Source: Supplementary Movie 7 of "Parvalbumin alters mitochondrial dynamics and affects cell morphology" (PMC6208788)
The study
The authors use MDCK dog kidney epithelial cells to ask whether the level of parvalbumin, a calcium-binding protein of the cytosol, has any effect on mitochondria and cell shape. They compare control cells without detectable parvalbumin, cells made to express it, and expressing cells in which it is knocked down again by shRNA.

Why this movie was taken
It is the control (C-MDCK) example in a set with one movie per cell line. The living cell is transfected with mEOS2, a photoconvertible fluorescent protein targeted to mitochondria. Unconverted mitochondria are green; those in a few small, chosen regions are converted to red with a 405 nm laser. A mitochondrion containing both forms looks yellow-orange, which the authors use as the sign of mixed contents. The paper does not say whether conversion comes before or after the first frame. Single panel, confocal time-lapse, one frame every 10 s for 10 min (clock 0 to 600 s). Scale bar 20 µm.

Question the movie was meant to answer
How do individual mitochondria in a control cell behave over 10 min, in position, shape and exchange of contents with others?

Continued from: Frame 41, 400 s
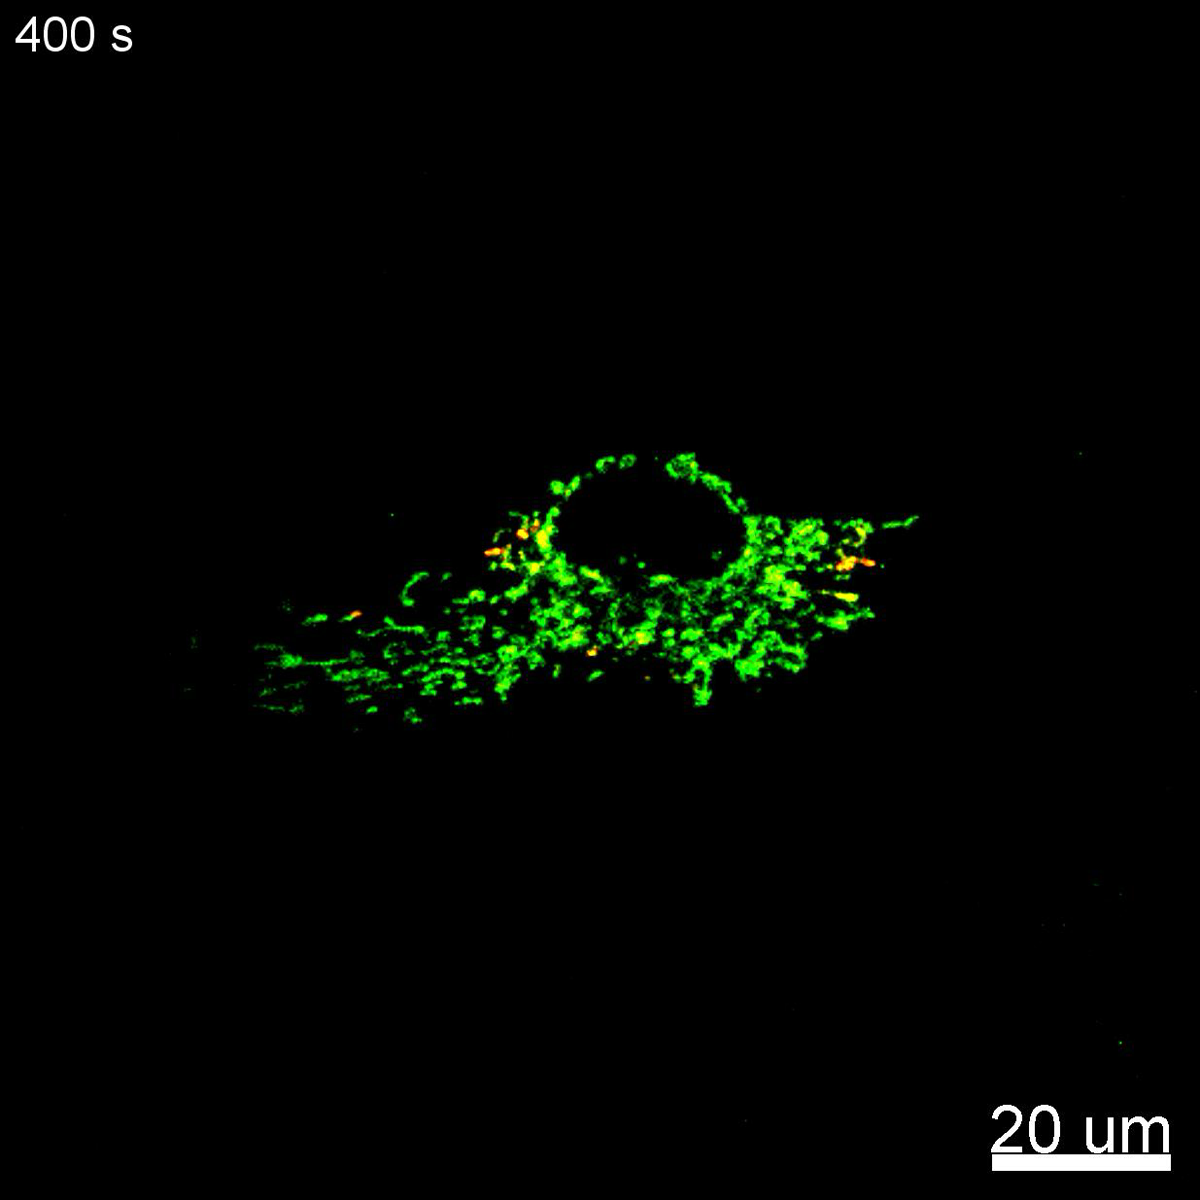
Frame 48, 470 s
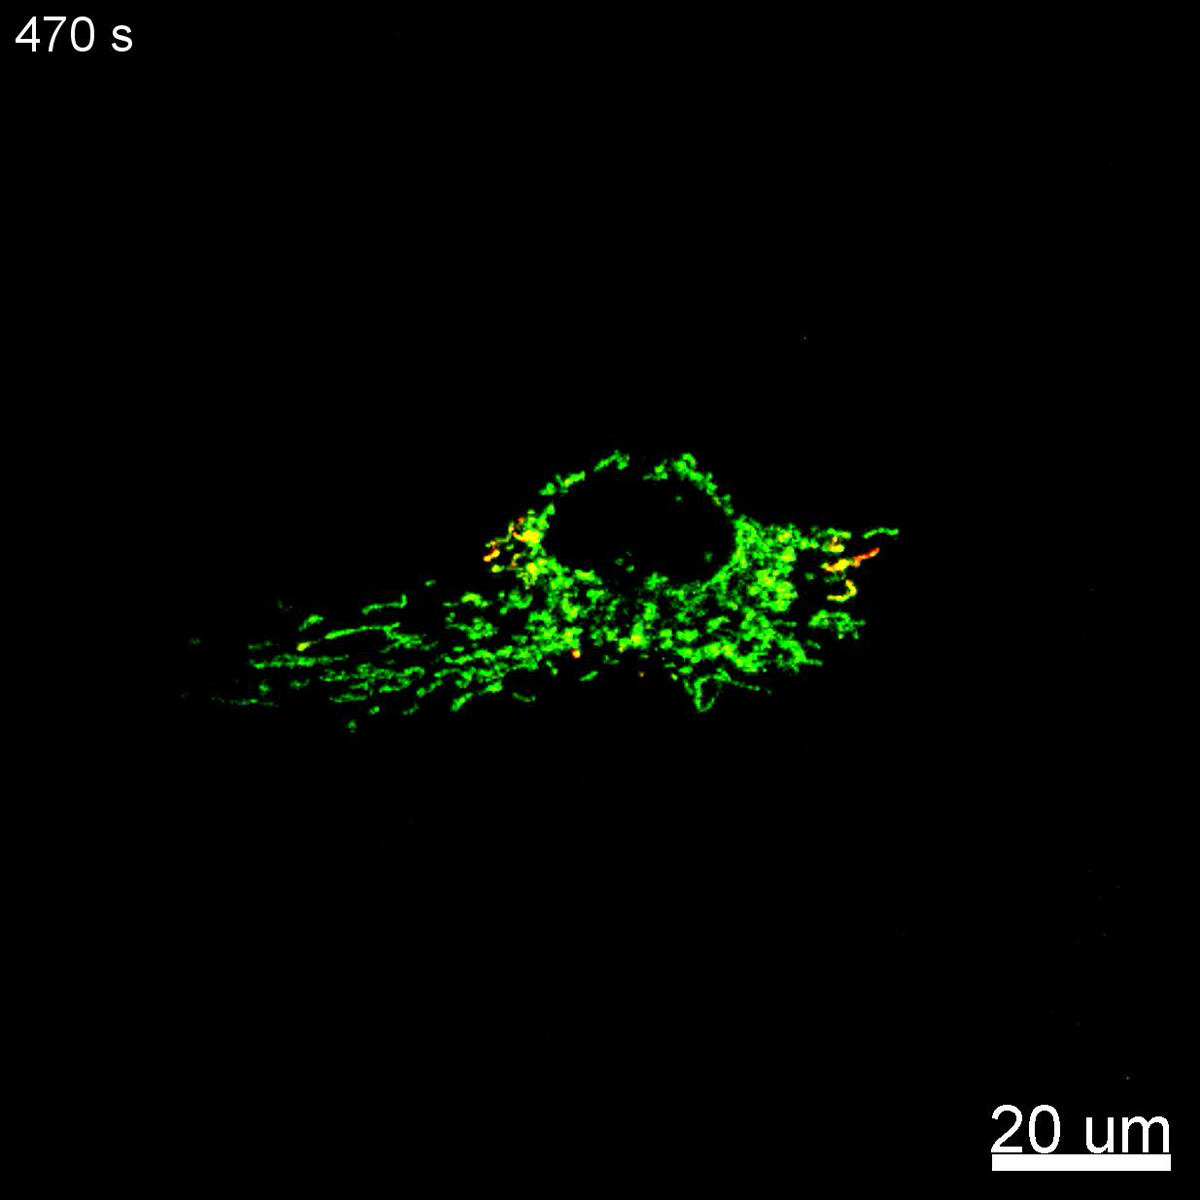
The cell's long-range traveller fuses with the small untagged mitochondrion it met, giving the clearest content exchange so far. Tag that was confined to the rear half at 400 s spreads forward by 410 s and is even along the whole body by 420 s. The tagged signal is diluted rather than lost: the joined body holds at least as much converted signal as the traveller had, and about as much unconverted signal as the two partners together. Fusion with free matrix mixing predicts exactly this; overlap does not. The mixed mitochondrion then abuts the outer end of a longer untagged strand at 440-450 s but has parted from it by 460 s, leaving that strand untagged, so not every contact leads to exchange. It travels on alone, about 17 µm in all since 350 s by 470 s (roughly 1.5 µm of this is whole-cell drift).

Other unconverted strands in the extension are long and aligned around 440 s, while at the cell margin beyond the concave edge a blunt protrusion opens into a thin loop by 430-440 s, beside a thin new tubule. Microtubule motors could draw out both, although a focus shift may contribute.

At the far periphery, one tagged mitochondrion stretches outward to about 4 µm, end to end with its inner partner, and the mixed rod bends into a hook. In the mass, converted signal remains clearest in the row beside the nearest tagged pieces.

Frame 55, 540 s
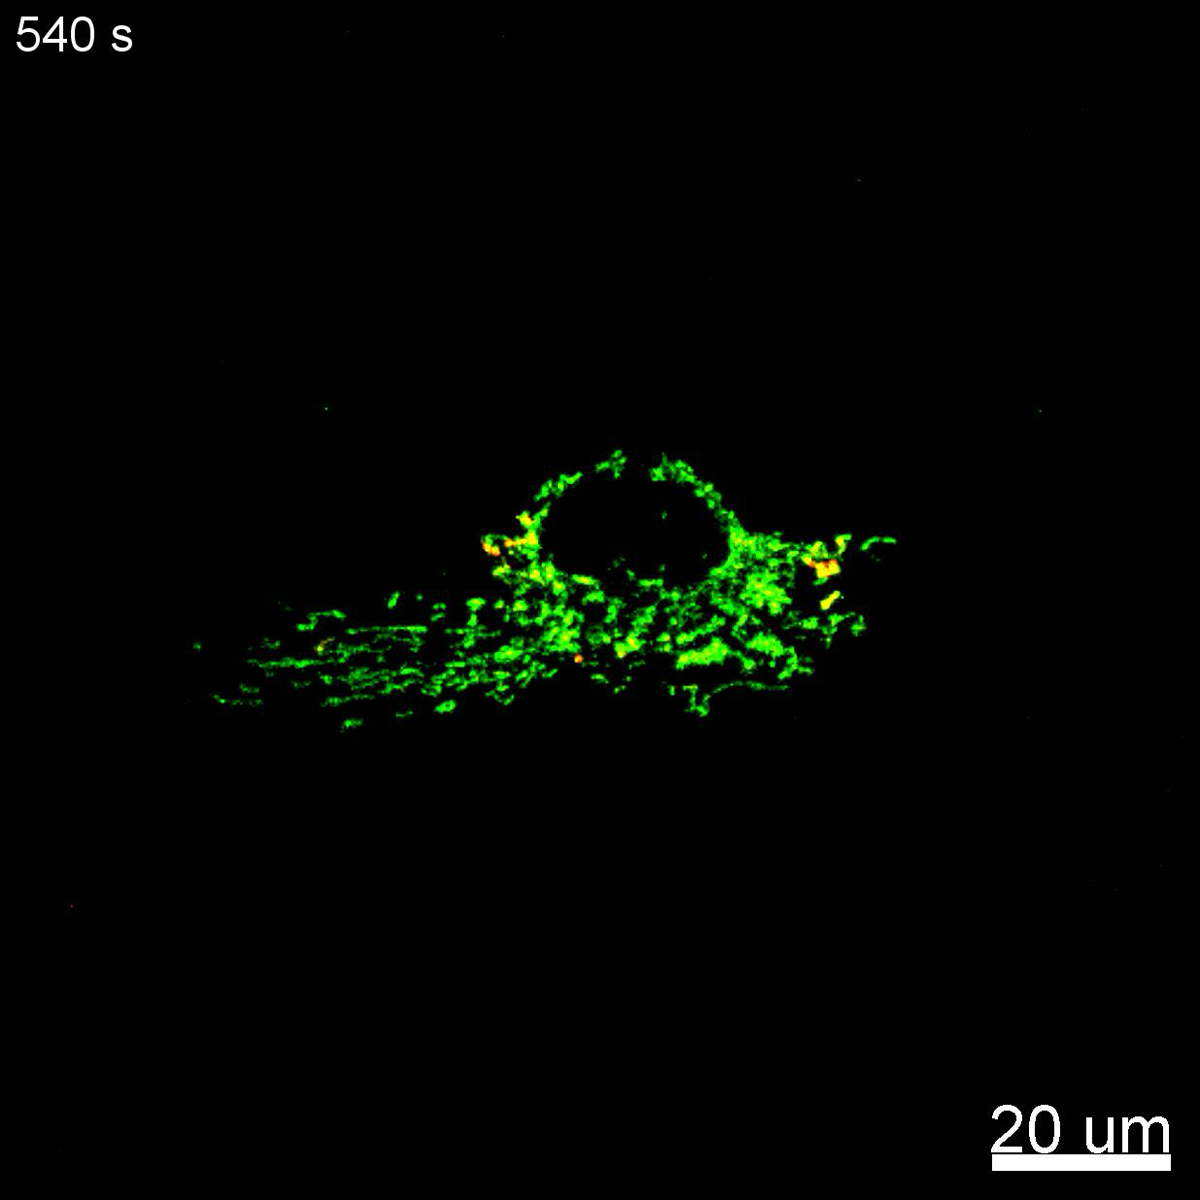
The cell now pulls its stretched tagged mitochondria back in. At the far periphery, the outward-pointing one holds its place until 490 s, then its tip draws in by about 2 µm within 10 s and it comes to lie alongside its inner partner. By 520-540 s they form a compact, mixed cluster with their neighbours, while the hook shortens to a rod by 500-510 s. This fast recoil fits loss of a motor pull or tether. Clustering could reflect fusion, but overlap and earlier mixing prevent a clear reading.

Beside the nucleus, the tagged pieces draw closer: the inner ones form a strand running into the perinuclear row by 530-540 s, but the outer one is still separated from it by a gap. That row now carries clearly more converted signal than the mass elsewhere, through fusion or through tagged pieces lying on it.

In the extension, the traveller's outward run is over. It curls up at 510-520 s and lies about 2 µm back toward the nucleus by 540 s. It keeps its mixed signal, with no clear loss of total tag, so the exchanged contents have not separated again.

Beyond the concave edge, the thin loop collapses into a clump by 510-520 s, and the thin tubule beside it thickens into a continuous untagged strand about 9 µm long, through motor pulling or by entering the section. The main tagged grain there stays put.

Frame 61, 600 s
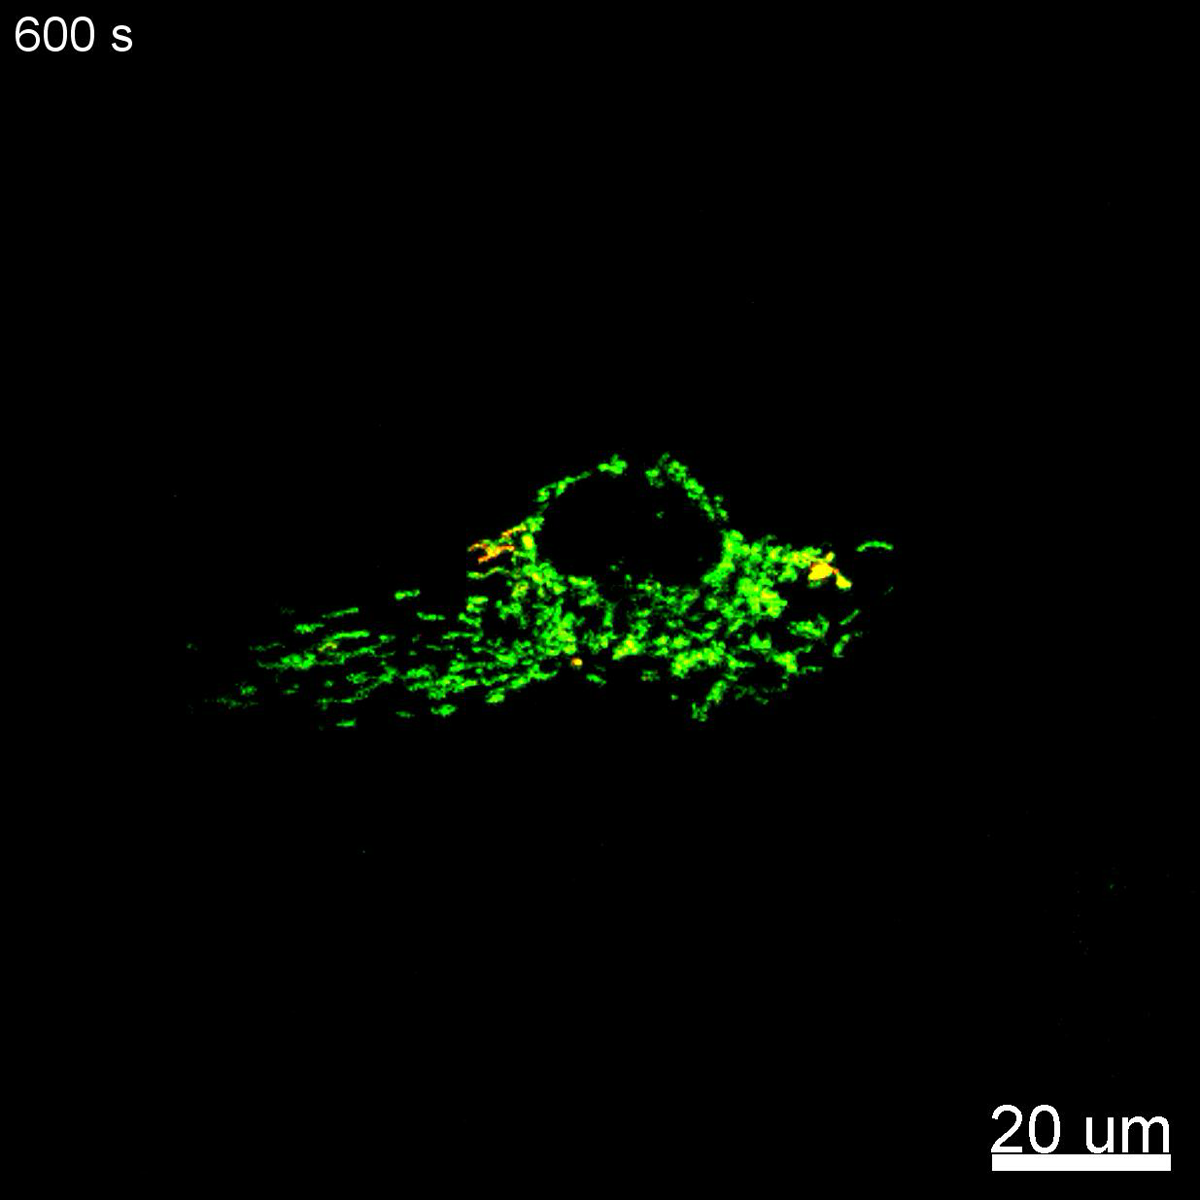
The cell ends the recording still reshaping its tagged mitochondria locally. At the far periphery, the mixed rod swings toward the neighbouring cluster, nearly touches it at 580 s and is bridged to it by 590 s. They form one apparently continuous, outward-pointing body that persists to 600 s, so fusion is more plausible than passing overlap, though tight contact would look the same and both were already mixed. Beside the nucleus, the outer and inner tagged pieces join at 570 s and then draw out into forked threads. One outer thread, with little tag at 550-560 s, carries it clearly by 590-600 s, again suggesting exchange.

The long untagged tubule beyond the concave edge shortens and breaks up from 570 s; division or a focus shift could explain this. Strands in the extension change length from moment to moment but stay well aligned. The traveller, still mixed, stays within about 1 µm of where it stopped, now beside an untagged strand that gains no clear tag, and the concave-edge grain stays put.

Over 10 min, this control cell shows constant shape change, mostly short-range movement and one long run. Exchange looks local and stepwise, passing between neighbours that touch; converted signal rises in the perinuclear row nearest the tagged pieces but not clearly at the far end of the nucleus, though dilution could hide small transfers.

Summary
This control MDCK cell keeps short mitochondria crowded around its nucleus and scattered through a tapering extension, and reshapes them constantly. In general, motors move and stretch mitochondria along microtubules, while fusion and division decide whether matrix proteins mix. After mEOS2 was converted in three places (between 10 and 20 s), the tag stayed mostly local, although it also rose in the nearest part of the perinuclear row. At the periphery, untagged neighbours then took up converted signal one at a time: a rod and a small fragment by 150 s, another neighbour by about 320 s, and a clump that became one evenly mixed rod with a tagged piece by 350-360 s. From 350 s, one tagged grain ran about 17 µm along the extension (to 470 s), probably by motor transport. On the way it joined a small untagged mitochondrion at 400 s and was evenly mixed with it by 420 s, then touched a longer strand at 440-450 s and left it untagged. Peripheral tagged mitochondria stretched by 470 s, recoiled after 490 s, and gathered into a mixed, apparently continuous body by 590-600 s.

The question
The movie answers much of it. Position is clearest: most tagged mitochondria stay near where they were marked, with one long run (350-470 s). Shape changes throughout, by bending, stretching and retraction, but division cannot be separated from tilting out of the section. Exchange is well supported once, by the traveller at 400-420 s, and probable at the periphery at 140-150 s and 330-360 s, where untagged pieces become mixed and stay so. Other contacts (360 s, 440-450 s) leave no detectable transfer. In the mass, converted signal rises in the row beside the nearest tagged pieces, partly at once, so stray conversion may contribute; the far end of the nucleus shows no clear rise. One control cell says nothing about parvalbumin's effect.

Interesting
1. The traveller's fusion can be followed as a budget. Its tag spreads through the joined body within 20 s of contact, and the unconverted signal afterwards roughly equals the sum of the two partners, with no loss of converted signal. Overlap or bleaching would not give this. Fairly sure; one event. Test: faster two-channel z-stacks, with and without mitofusin knockdown.

2. A stretched mitochondrion shortened by about 2 µm within 10 s after 490 s, and the outlying grain jumped back about as far between 290 and 300 s, suggesting release of a pull or tether. Fairly sure of the movements in the section, unsure of the cause. Test: faster volumetric imaging with labelled microtubules, and kinesin inhibition or acute nocodazole.

3. The nucleus shifts about 5 µm toward the extension over 10 min, the outer edge of the extension's main mitochondrial population advances by a similar amount, and the opposite margin follows by about 4 µm. The whole population therefore translates together, as in cell migration or stage drift, so some mitochondrial displacement is passive. Moderately sure of the shift, unsure of its cause. Test: nuclear and membrane labels with fixed fiducial beads.

